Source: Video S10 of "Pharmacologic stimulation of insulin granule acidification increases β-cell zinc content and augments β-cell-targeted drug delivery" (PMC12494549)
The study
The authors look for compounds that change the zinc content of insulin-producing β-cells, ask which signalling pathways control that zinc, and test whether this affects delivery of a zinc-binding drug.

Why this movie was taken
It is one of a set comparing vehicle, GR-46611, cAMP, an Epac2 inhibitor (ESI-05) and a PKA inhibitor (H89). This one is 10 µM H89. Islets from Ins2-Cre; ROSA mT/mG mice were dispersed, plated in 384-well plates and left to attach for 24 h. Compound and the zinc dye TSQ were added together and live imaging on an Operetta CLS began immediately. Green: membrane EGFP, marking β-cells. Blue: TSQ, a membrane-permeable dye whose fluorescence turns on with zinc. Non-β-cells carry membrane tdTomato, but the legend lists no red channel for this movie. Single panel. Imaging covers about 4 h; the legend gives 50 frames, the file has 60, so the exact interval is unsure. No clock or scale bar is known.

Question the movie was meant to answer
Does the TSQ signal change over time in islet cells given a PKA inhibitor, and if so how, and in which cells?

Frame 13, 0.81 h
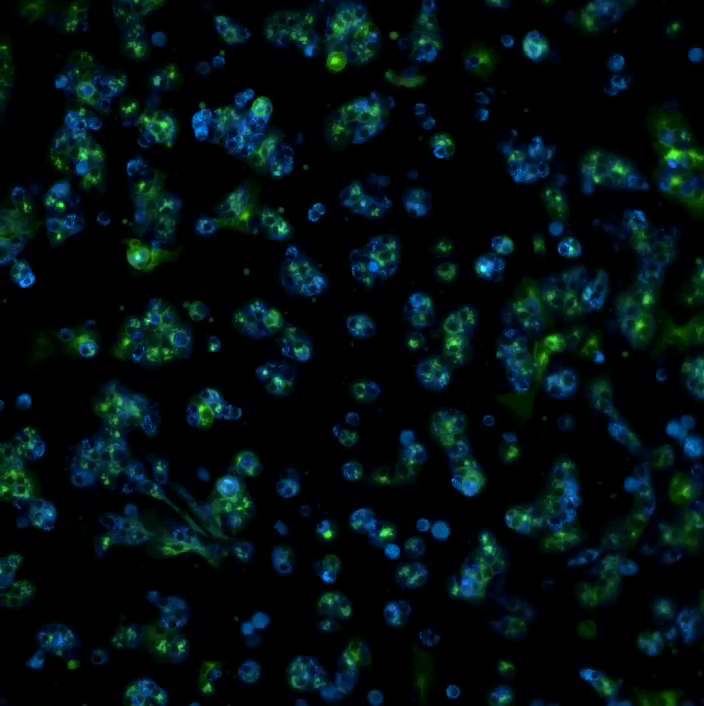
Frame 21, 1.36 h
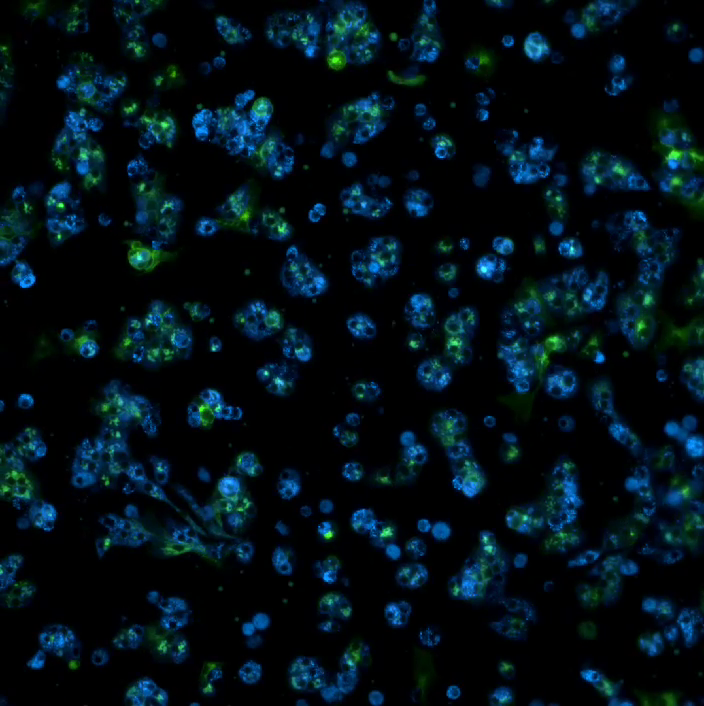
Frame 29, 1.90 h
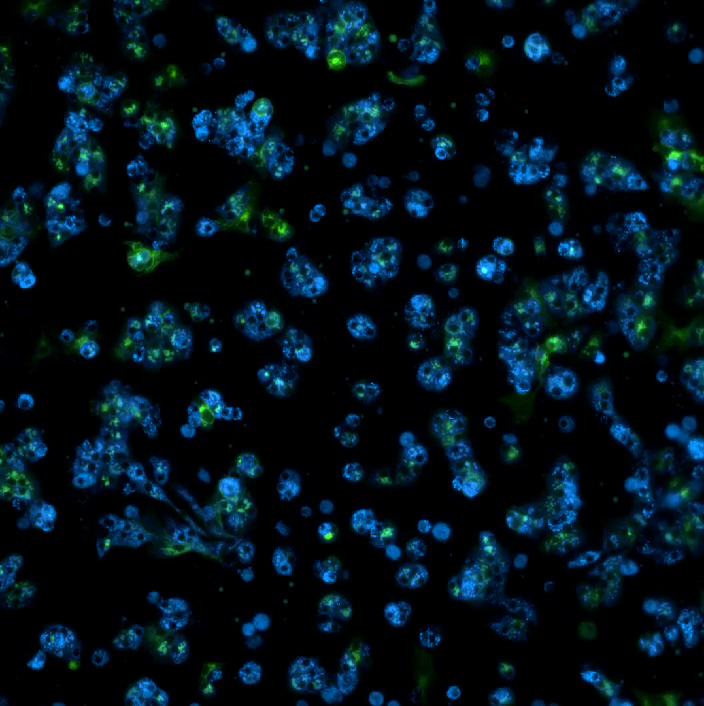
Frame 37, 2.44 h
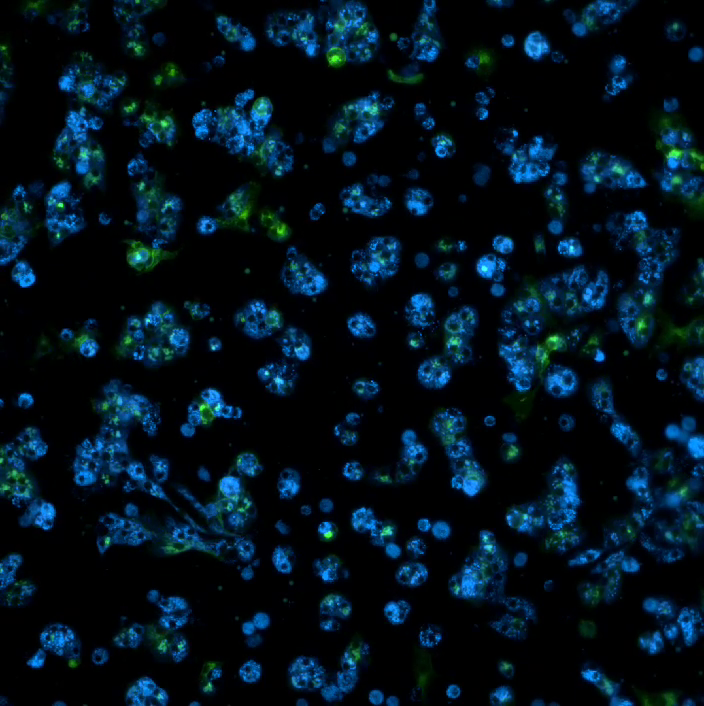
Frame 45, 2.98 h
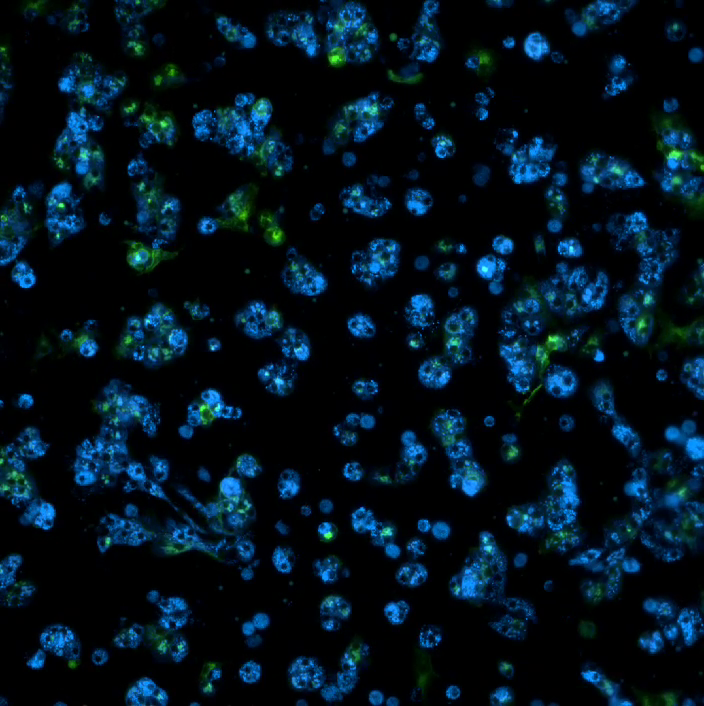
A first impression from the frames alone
TSQ loss spreads slowly through one neighbourhood from two nearby β-cell sites and skips some cells. Seen: a β-cell pair dims between 0.81 and 1.36 h. A second group halves between about 1.36 and 1.56 h. Neighbours with and without EGFP then dim over hours, out to about five cell diameters, while some cells in between keep their TSQ and EGFP stays in the β-cells. Cells elsewhere hold a plateau. Inference: one burst of a small diffusing molecule should cross this distance much faster and spare nobody. Continuing release from failing cells, a relay with cell-to-cell differences in sensitivity, or a patch of altered medium or substrate fits better. Two close start sites hint at a shared local cause. The notes report broad loss in the cAMP and ESI-05 recordings, so this could be the same process in miniature.

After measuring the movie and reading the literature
Zinc-dye loss clusters around two spots
In islet cells given a PKA inhibitor, the zinc-dye signal held or rose nearly everywhere, but 19 of 306 cell-sized objects, all in one patch, faded strongly, earliest at two spots and later further away; what links them is untested.

What cannot be tested here comes first: no file carries a death dye, an extracellular zinc sensor or a block of cell communication, and there is one H89 movie. Cause and transmission remain open.

What is seen is a striking exception to the paper's H89 result. TSQ, the zinc dye, climbs across most of the field for four hours. Yet 19 of 306 objects ended below 70% of their peak, and all 19 lie in one patch [12]. Shuffled positions never gave such clustering [12]. Drift is about a pixel and EGFP persists in dimming EGFP cells, so focus and bleaching are poor explanations [4,12].

The patch has an order in time, shown less firmly. An upper pair turned down at about 1.0 h and a group beside the spread cell at about 1.3 h [14]. Among 25 later objects, onset rose with distance from the nearer site (rho 0.53, p 0.006) [28], and a search over all pairs of origins returned nearly the same two places (0 of 500 permutations; p 0.0075 without start cells) [22,28]. Other tests were weaker or negative: keeping late-loading objects lowers rho to 0.39 (p 0.039), neither site alone predicts onset [14], one centre fails, and neighbours inside the patch do not share onset beyond chance [22].

Two details of the first report change. No object within the strongly affected area kept its signal (20 of 20 below 0.85), although depth varied [14,22]. Cells elsewhere were still rising [14].

Of five other movies, none has a two-site patch. Vehicle S3 and S6 and GR-46611 S7 lack clustered loss; cAMP S8 and ESI-05 S9 lose TSQ in most of the field (256 of 302; 352 of 380) [13], with spatially ordered timing [17,28]. Fronts there look faster and single-object loss quicker than in S10 [28], so a shared process is only possible. Loss earlier toward the right in both S8 and S9 [28] also hints at an outside gradient.

I lean, at 45%, to local stress or failure reaching neighbours through something released or shared. Uneven medium, compound or substrate is close behind at 37%, because a fixed gradient orders onset too.

The paper plots means and end-point fields only: H89 rising, cAMP and ESI-05 peaking then falling [18,19]; it does not describe spatial order [6,34]. The nearest paper opened describes ferroptotic trigger waves [33]; death and ROS were measured there, not here. New is one two-centred patch of TSQ loss in one movie.

Decisive test: replicate H89 and vehicle wells with a membrane-impermeant death dye, under flow and without, and with ferrostatin-1.

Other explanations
1. Local patch or gradient of medium, compound, dye or substrate, no signal between cells: about 37%. For: loss is earlier toward the right in both S8 and S9 (timing v x rho -0.76 and -0.36) [28], which suggests a shared outside gradient; dimming objects in S10 were already brighter at frame 5 (25.1 v 18.9) [22]; no neighbour autocorrelation of onset in the patch [22]. Against: two-centre fit; early TSQ level does not predict loss in S10 (rho 0.11, p 0.06) [22].
2. Independent failing cells clustered by chance or islet of origin: about 10%. For: varied depth among neighbours [14]. Against: clustering far outside shuffles, separate clusters involved [12].
3. Light damage or bleaching alone: about 5%. Against: same-protocol vehicle fields and the rest of this field keep rising [13,14]; UV with dye may be a co-factor.
4. Focus, drift, compression or moving debris: about 3%. For: up to 3 of 19 objects appeared late [14]; rims from 1 px drift [4]. Against: persistent EGFP in dimming EGFP cells [12], interior loss [4].
5. H89 acting uniformly through PKA: very unlikely for the patch, since 219 objects across the field end above 90% of peak [39].

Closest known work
PMC11639682 (passages opened [33]), the nearest opened: ferroptotic trigger waves in human RPE cells, 5.5 um/min over at least 5 mm, crossing cell-free gaps of 35-118 um. Same: slow distance-ordered change from foci. Differs: death and ROS were measured there; here only TSQ loss over about 120 px with no scale. Left as new: a two-centred TSQ-loss patch in dispersed islet cells, one movie.
PMC12494549 (opened): same movies, means and end points only.
PMC11947162 (abstract only [27,36]): ferroptosis passes by membrane contact; several dimming objects here are visibly separate.
PMC8859919 (abstract only [26,31]): ZnT8 loss protects islets from hypoxia- and cytokine-induced death; no spread.
PMC10141224 (passages opened [38]): TSQ compared with other probes; no spatial loss.
Searches [26,31,32,36] found no report of spreading TSQ loss in islet cells; they cover openly licensed titles and abstracts only.

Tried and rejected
One common centre (p 0.53) [22]. Distance from either site alone (rho -0.08, 0.17) [14]. Onset autocorrelation within the patch: not significant [17,22]. Early TSQ level as predictor: none in S10; weak in S9 for depth (rho 0.17) and S8 for onset (rho -0.15) [22]. Crowding: denser regions lose slightly earlier in S8 (rho -0.28), no effect in S9 (0.03); brighter objects lose slightly later (0.18, 0.27) [28]. Apparent EGFP gain in lost cells [35]: rejected as over-subtraction of blue; S8 raw green 29.1 at frames 1 and 60, and green/blue lower envelope varies 0.13-0.48 [39]. Frame-to-frame structure correlation as a vitality test: uninformative [35]. Linear v diffusive front: not separable [28]. Speed in micrometres: no reliable scale.

